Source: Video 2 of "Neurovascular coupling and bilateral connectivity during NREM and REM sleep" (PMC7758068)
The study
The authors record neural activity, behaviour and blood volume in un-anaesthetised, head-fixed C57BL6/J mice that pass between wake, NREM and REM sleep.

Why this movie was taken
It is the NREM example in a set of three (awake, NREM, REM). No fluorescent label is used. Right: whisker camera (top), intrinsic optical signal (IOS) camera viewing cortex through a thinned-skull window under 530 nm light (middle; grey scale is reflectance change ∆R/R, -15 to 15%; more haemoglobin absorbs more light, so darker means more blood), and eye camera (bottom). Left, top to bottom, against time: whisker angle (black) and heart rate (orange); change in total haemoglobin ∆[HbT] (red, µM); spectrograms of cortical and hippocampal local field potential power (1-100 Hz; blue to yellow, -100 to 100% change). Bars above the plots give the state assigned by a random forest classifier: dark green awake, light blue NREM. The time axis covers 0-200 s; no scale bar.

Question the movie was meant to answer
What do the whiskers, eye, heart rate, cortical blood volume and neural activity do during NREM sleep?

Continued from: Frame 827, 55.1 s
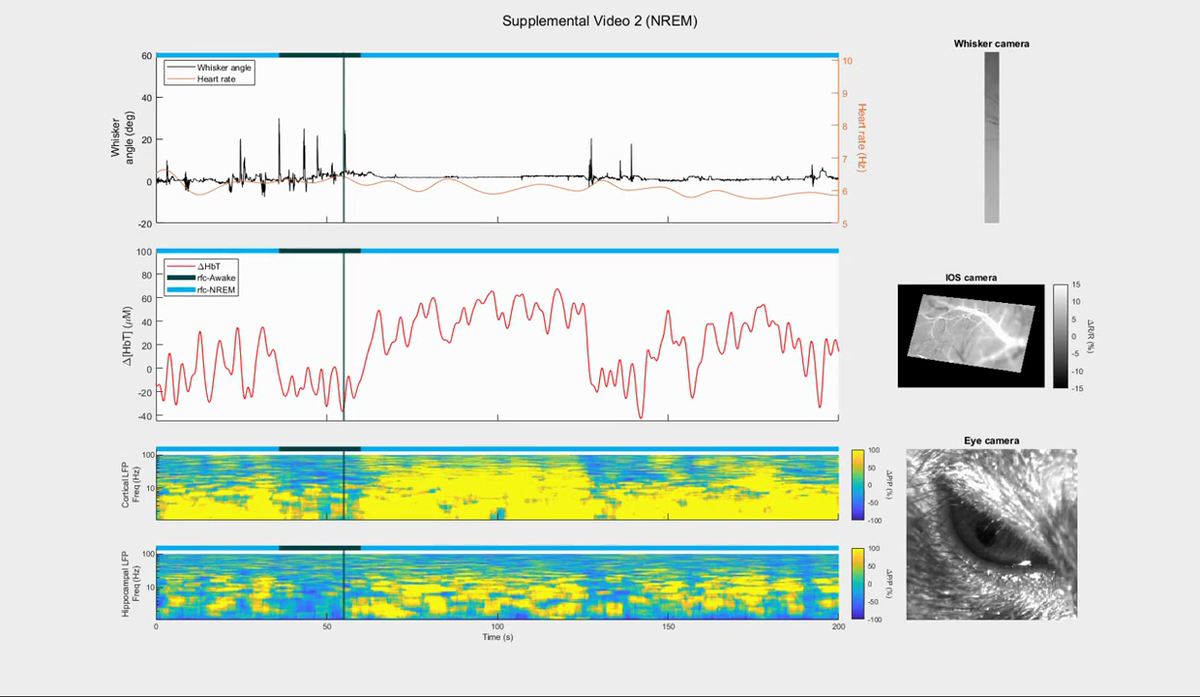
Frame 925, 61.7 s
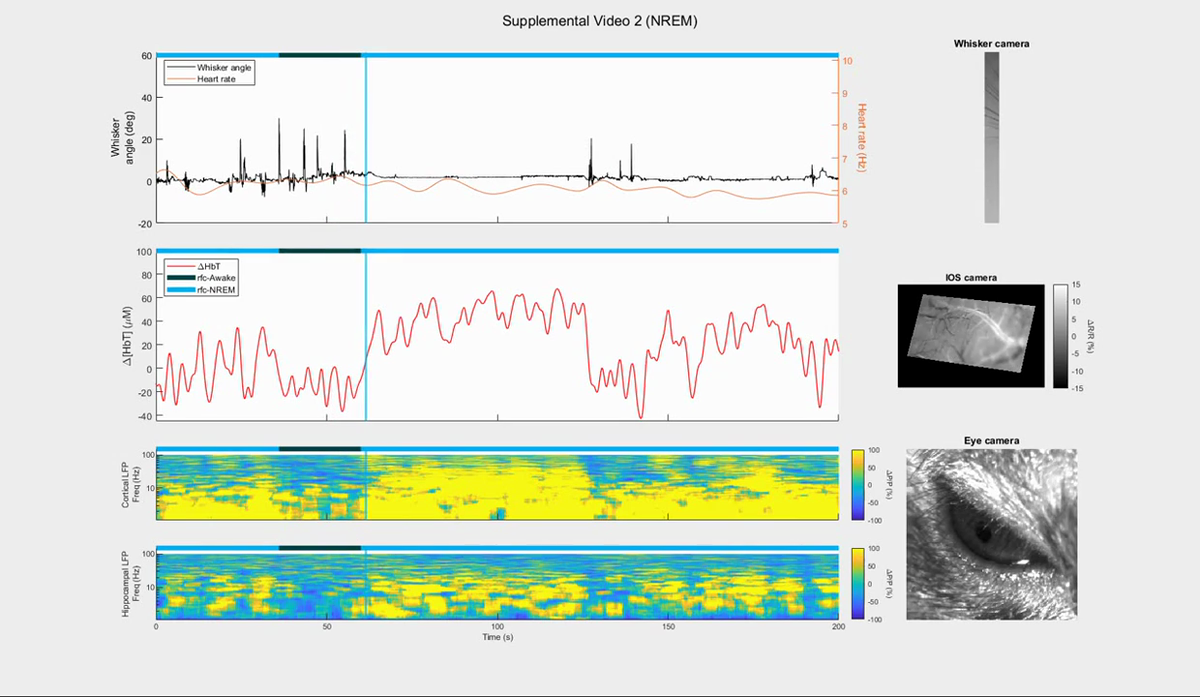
The mouse falls back into NREM sleep, and its cortical arteries begin to dilate, probably as arousal tone fades and synchronised neural activity returns. The vessels first complete another awake cycle: total haemoglobin partly recovers about a second after the whisker jerk, perhaps aided by functional hyperaemia, but drops again to about -25 µM at 58 s, when the upper branches are bright. It then climbs above zero by 61.7 s, and the fine branches turn dark.

The classifier switches to NREM at about 60 s, as cortical power rises both at low frequencies and above 30 Hz. The whiskers are nearly still and the pupil starts to shrink at about 59 s, losing about a third of its area, both fitting weaker noradrenergic drive. Refilling starts about two seconds before the switch and slightly before the pupil shrinks, but the classifier probably scores in blocks of seconds and the spectrogram is smoothed in time, so this order does not show that vessels lead sleep. Heart rate drifts slightly down, so it cannot explain the filling.

The broad vessel stays bright, most of all along both edges, while the arterial branches refill. A narrowed vein that has not yet regained its width would look like this.

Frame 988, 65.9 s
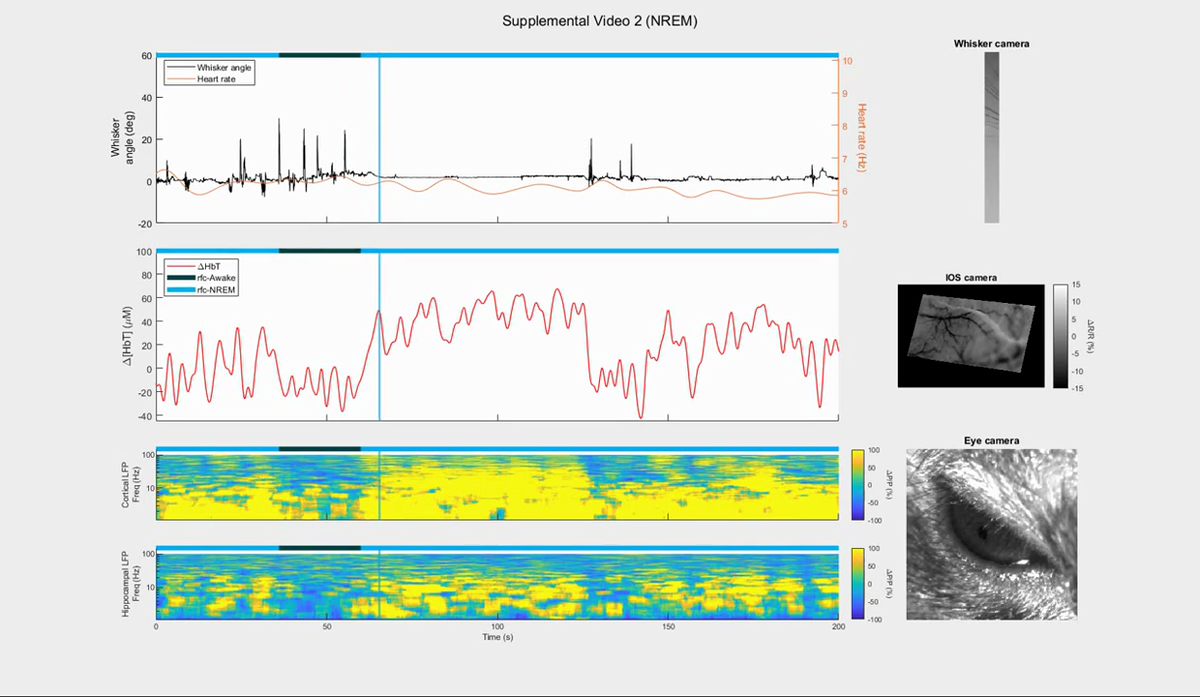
The early-NREM cortex fills to its highest blood volume so far, as its arteries dilate through one sustained rise. Total haemoglobin climbs from about 10 µM to nearly 50 µM at 65 s, past the earlier NREM peaks, and is just starting to fall. The fine branches and surrounding tissue darken progressively, with the branches clearest from 64.5 s, so filling probably includes both pial arteries and the smaller vessels beneath.

Cortical power builds across low and middle frequencies and above 30 Hz while the whiskers stay still and the pupil shrinks to about half its area of 4 s earlier. Synchronised neural activity may be driving dilation as noradrenergic constriction fades; vasomotion could add to this peak. Heart rate rises only slightly, to about 6.3 Hz, too little to be a likely main cause.

A fine artery running alongside the broad vessel is now strongly dark, but the broad vessel itself is still paler than the tissue. The two are therefore neighbours: the artery has already dilated, while the broad vessel, probably a vein, has hardly begun to refill.

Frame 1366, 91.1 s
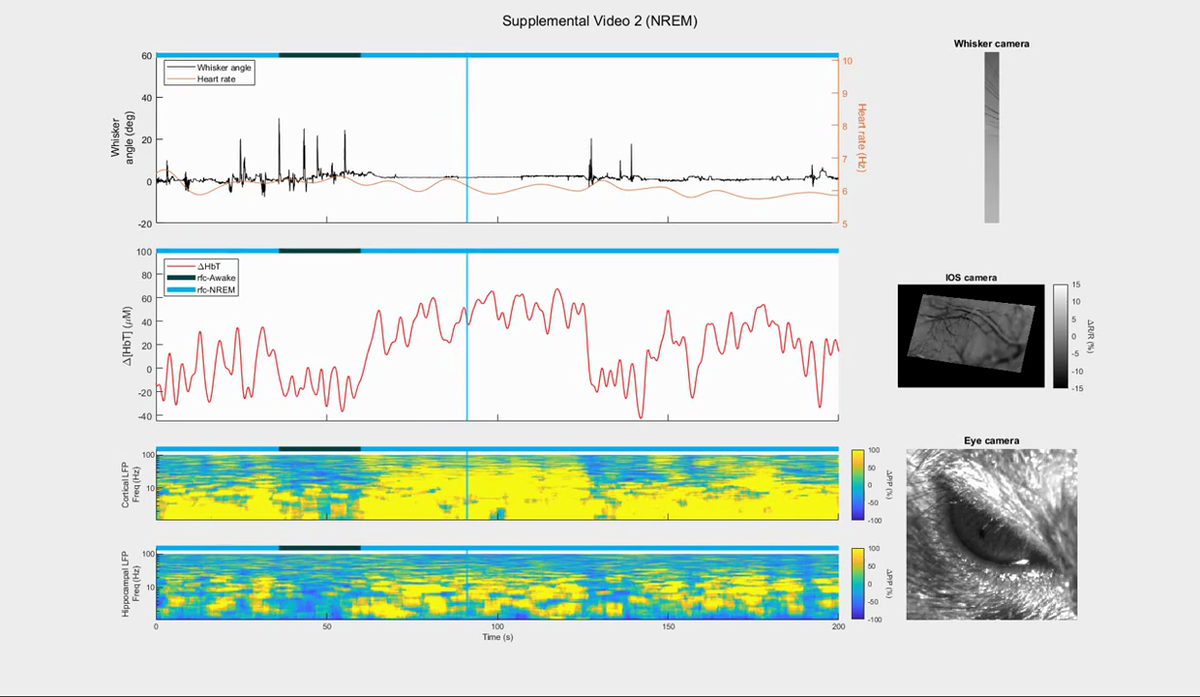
The mouse settles into sustained NREM sleep, and its cortical arteries keep cycling around a rising average blood volume. Right after the last peak, total haemoglobin drops about 35 µM to roughly 13 µM at 67 s. It then climbs unevenly to about 60 µM at 81 s, dips to about 22 µM near 86 s, peaks near 50 µM, and is about 40 µM now. The tissue is paler at 67-70 s, when the branches barely stand out or look slightly bright, whereas both are dark at 78-82 s and again at 91 s.

The whiskers are almost still and the pupil keeps shrinking through these large swings, so a constriction need not mark an arousal; vasomotion or fluctuating neural drive is more plausible here than for the pupil-linked emptying of lighter sleep. Heart rate peaks near 6.3 Hz around the 86 s trough, so it cannot explain the filling.

Cortical power stays strongly raised over most frequencies while hippocampal power rises only in patches. Sustained cortical activity with weak arousal tone probably lifts the average. The broad vessel loses its brightness by about 75 s and both of its margins then darken steadily, 10 s or more after the fine arteries. Two edges darkening together fit a vein slowly widening under sustained inflow, rather than a dilating artery or a sideways shift of the image.

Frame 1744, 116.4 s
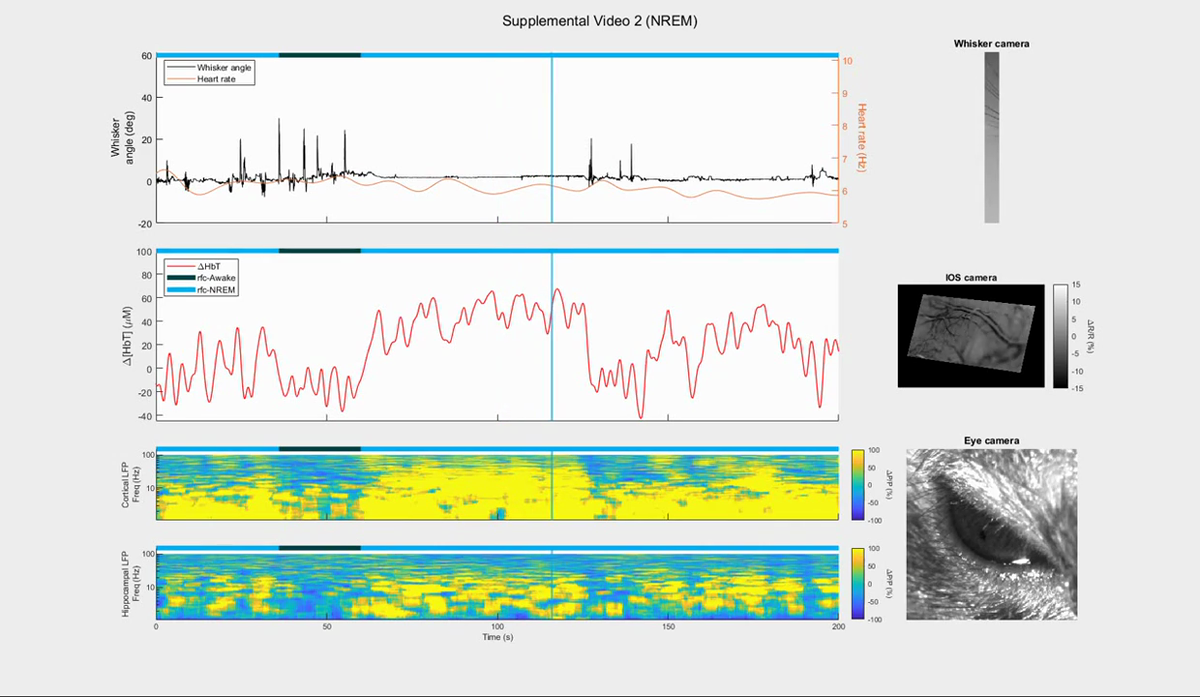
The sleeping cortex reaches a blood-volume plateau, with its arteries probably cycling around a persistently dilated state. Total haemoglobin climbs to about 65 µM by 98 s, dips to roughly 35 µM at 103 s, and returns to 63 µM at 107 s. It then falls in steps to around 30 µM at 114.6 s and is now climbing steeply again, at nearly 60 µM. The tissue is dark near 99.5 s, paler at 103.7 s, dark again at 107.9 s, palest of this interval near 114.6 s and dark again now. Even at the troughs haemoglobin exceeds its awake values, although the fine branches then barely stand out.

The whiskers stay nearly still and the pupil remains a tiny dot, so these dips show no outward arousal, which favours vasomotion or fluctuating neural drive. Heart rate is slow, near 5.9 Hz, around the 98 s peak, so faster beating did not cause it. Cortical power remains strongly raised up to the highest frequencies, consistent with continued neural dilation while noradrenergic tone is probably low. The average has stopped rising, perhaps because this drive has levelled off or the arteries are nearing their limit. The broad vessel's two margins keep darkening through the dips, as expected of a vein filling slowly behind them.

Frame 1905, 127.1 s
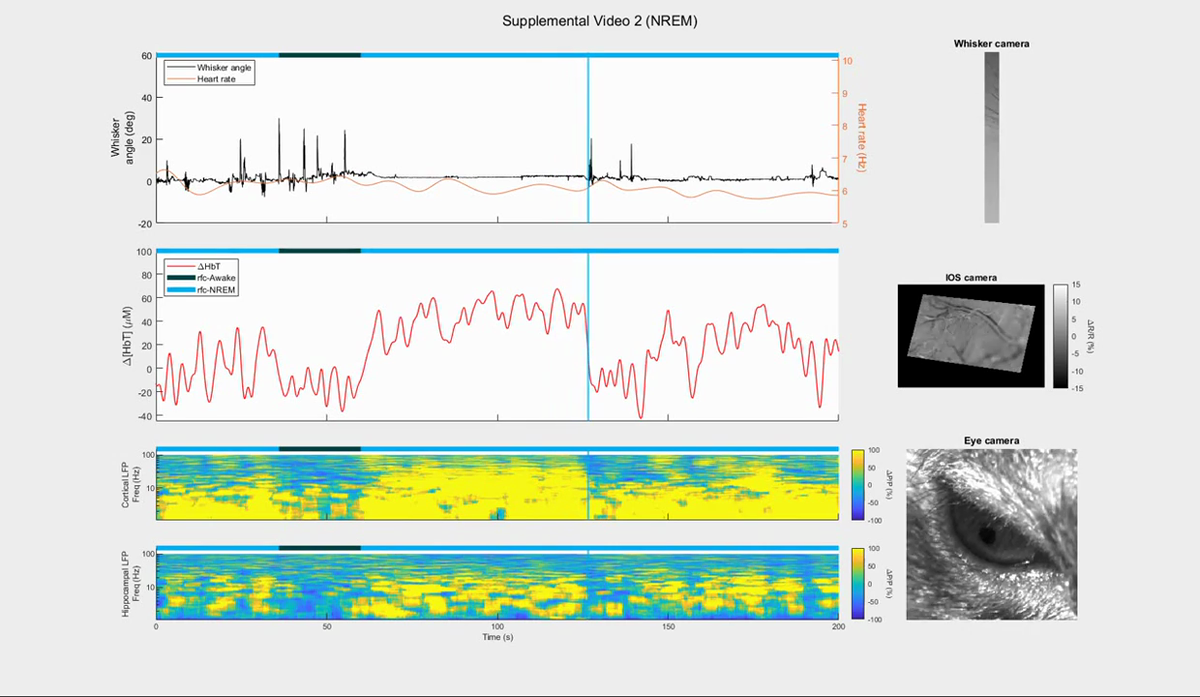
The sleeping mouse undergoes a strong arousal, and its cortical arteries abandon the dilated plateau within about 2 s. They first complete two more cycles, with total haemoglobin peaking near 65 µM at 118 s, dipping to about 40 µM and recovering to about 55 µM by 125 s, while the pupil stays a tiny dot. Haemoglobin then plunges to around zero or just below, the tissue pales, and several fine branches turn from dark to bright.

Over the same 2 s the pupil widens several-fold and the lids open, whereas the earlier plateau dips lacked any such sign. This favours a noradrenergic surge that constricts smooth muscle, though it is not measured. Cortical power also falls, most clearly at middle and high frequencies, so loss of neural dilatory drive probably contributes. The whisker jerk comes only now, after most of the emptying, so it is unlikely to be the cause. Heart rate stays near 6 Hz.

The classifier still reads NREM, so its label misses this arousal.

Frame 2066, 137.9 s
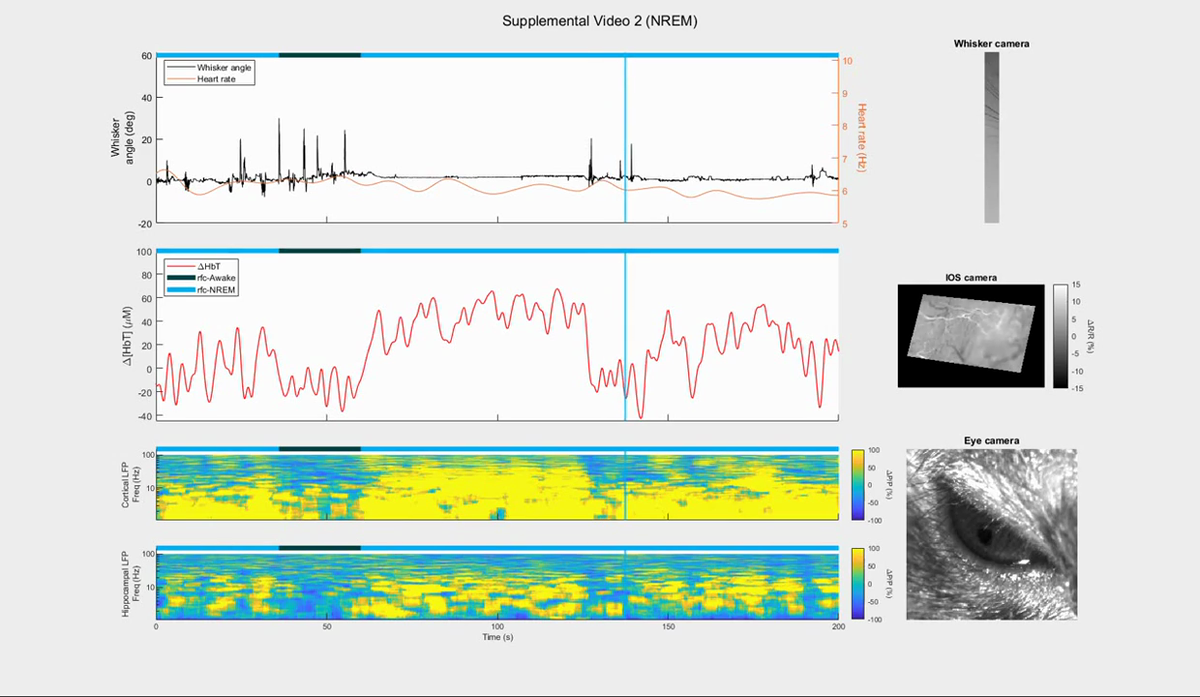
The mouse remains in a wake-like state for at least 10 s, with its cortical arteries held at a low, cycling blood volume although the classifier scores NREM throughout. Total haemoglobin finishes its fall to about -20 µM by 129 s, oscillates up to around zero or just above, and drops again to about -23 µM now, as in the scored awake bout. The pupil stays wide but pulses every 3 s or so, the lids stay open and cortical power remains reduced, mainly at middle and high frequencies. Sustained noradrenergic tone with weak neural dilatory drive would explain this low level. Heart rate barely rises, to about 6.3 Hz.

As in the awake bout, each pupil pulse comes close to a small peak in blood volume, and emptying follows about a second later. The latest one includes a whisker twitch near 136 s, so brief movement-related or neural filling followed by arousal-linked constriction is possible, and constriction does not always clearly precede movement. Vasomotion could produce a similar rhythm.

Fine branches brighten by 129 s, but the broad vessel's two dark margins fade only by about 134-136 s. Such delayed emptying, after an equally delayed filling, again fits a vein.

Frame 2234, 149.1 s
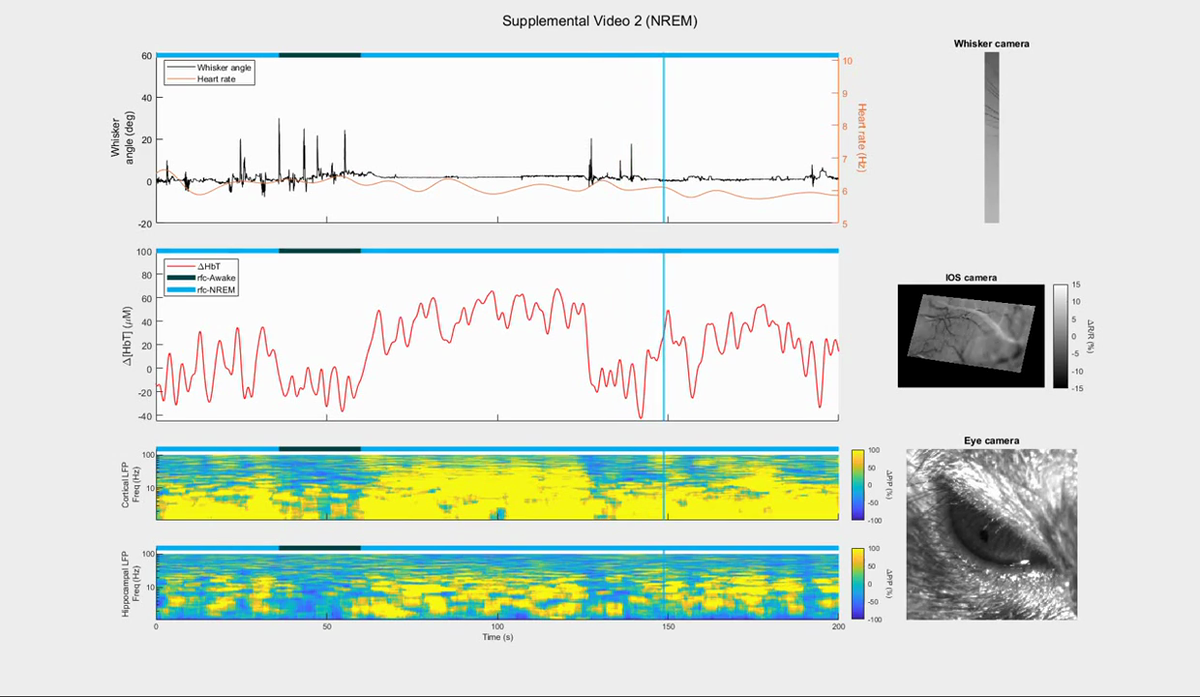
The mouse slides back from arousal toward NREM physiology, and its cortical arteries dilate again after one last, deep constriction. Total haemoglobin first rebounds only to just above zero near 139.6 s, then plunges to about -40 µM at 142 s, the lowest so far. It recovers to about 15 µM by 144 s, sags slightly, and is above 35 µM and rising now, with the fine branches dark again.

The deep emptying follows a whisker jerk at 139.2 s and a sharp pupil widening that peaks at about 140 s, so both probably mark an arousal pulse that then constricts the arteries, although vasomotion could also contribute. The pupil then shrinks to less than half its peak area by 142.5 s, while blood volume is still near its lowest, and continues to narrow as the vessels refill. The whiskers stay still and cortical power strengthens, above 30 Hz as well from about 144 s. Waning noradrenergic tone and returning neural drive could therefore both permit refilling. Heart rate stays near 6.1 Hz.

The broad vessel is bright at the trough and stays pale as a dark artery beside it refills, favouring a slowly responding vein alongside an artery.

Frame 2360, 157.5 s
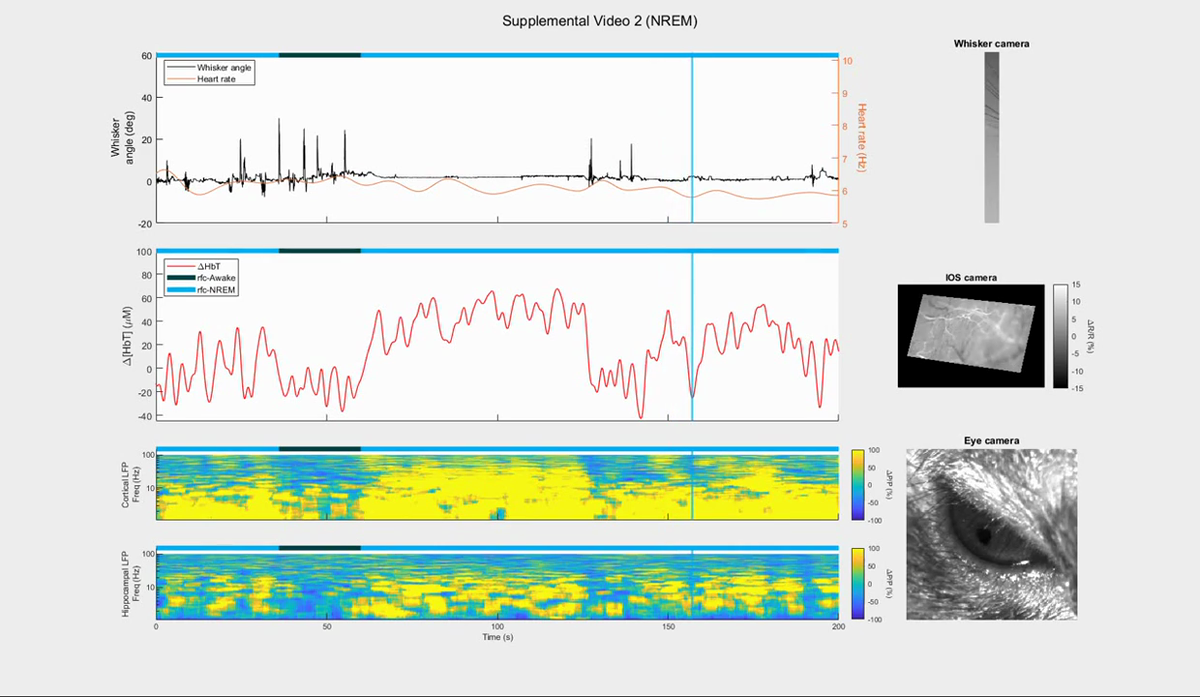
The sleeping cortex fills to a peak, then empties abruptly, probably in a micro-arousal that reaches the vessels and pupil with almost no movement. Total haemoglobin peaks near 50 µM at about 150 s, with the arterial branches strongly dark, and falls to about 20 µM by 153 s while the pupil stays small. This first step could be ordinary vasomotion. After a brief pause near 25 µM, haemoglobin plunges from about 154.5 s to nearly -25 µM at 157 s, and the fine branches turn bright.

The pupil starts to widen at the same moment, about 154.5 s, and triples in area within 2 s; the lids open slightly, while the whiskers barely shift. Low-frequency cortical power persists, but power above 30 Hz falls from well above baseline at 150 s to below it by 156 s. Two explanations therefore remain open: a noradrenergic pulse, which is unmeasured, and a transient loss of the faster neural activity that accompanies dilation. Both may act together. Heart rate drifts down to about 5.8 Hz, with no sign of a cardiac arousal response. The classifier still reads NREM.

Thin bright branches now stand apart from the broad pale vessel, supporting adjacent arteries and a slower vein.

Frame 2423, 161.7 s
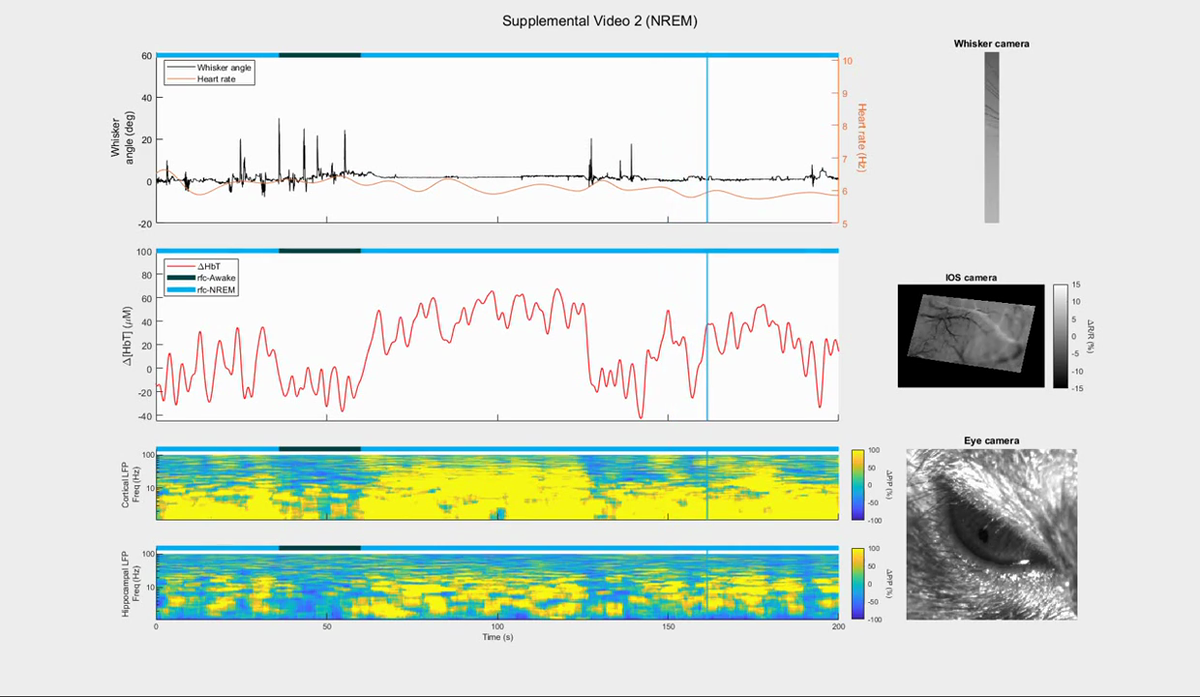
The sleeping cortex refills in two steps, probably as the micro-arousal's constricting drive fades and continuing NREM neural activity can dilate the arterioles again. Total haemoglobin climbs from about -25 µM to just above zero by 159.5 s, slows briefly, then rises to about 35 µM by 161.7 s. The tissue darkens during the first step while some upper surface branches stay bright; these turn strongly dark only between 161.0 and 161.7 s. Deeper small vessels may therefore begin refilling before those pial arteries dilate fully, although the camera cannot separate depths.

The pupil stays relatively wide at first, then narrows modestly, consistent with waning noradrenergic tone. The whiskers stay still, so movement did not evoke the refilling, and low-frequency cortical power remains raised. Heart rate recovers only from about 5.8 to 6 Hz, too little to be a likely main cause. Vasomotor rebound could contribute.

The broad vessel remains pale while the branches turn dark, again fitting a slower vein.

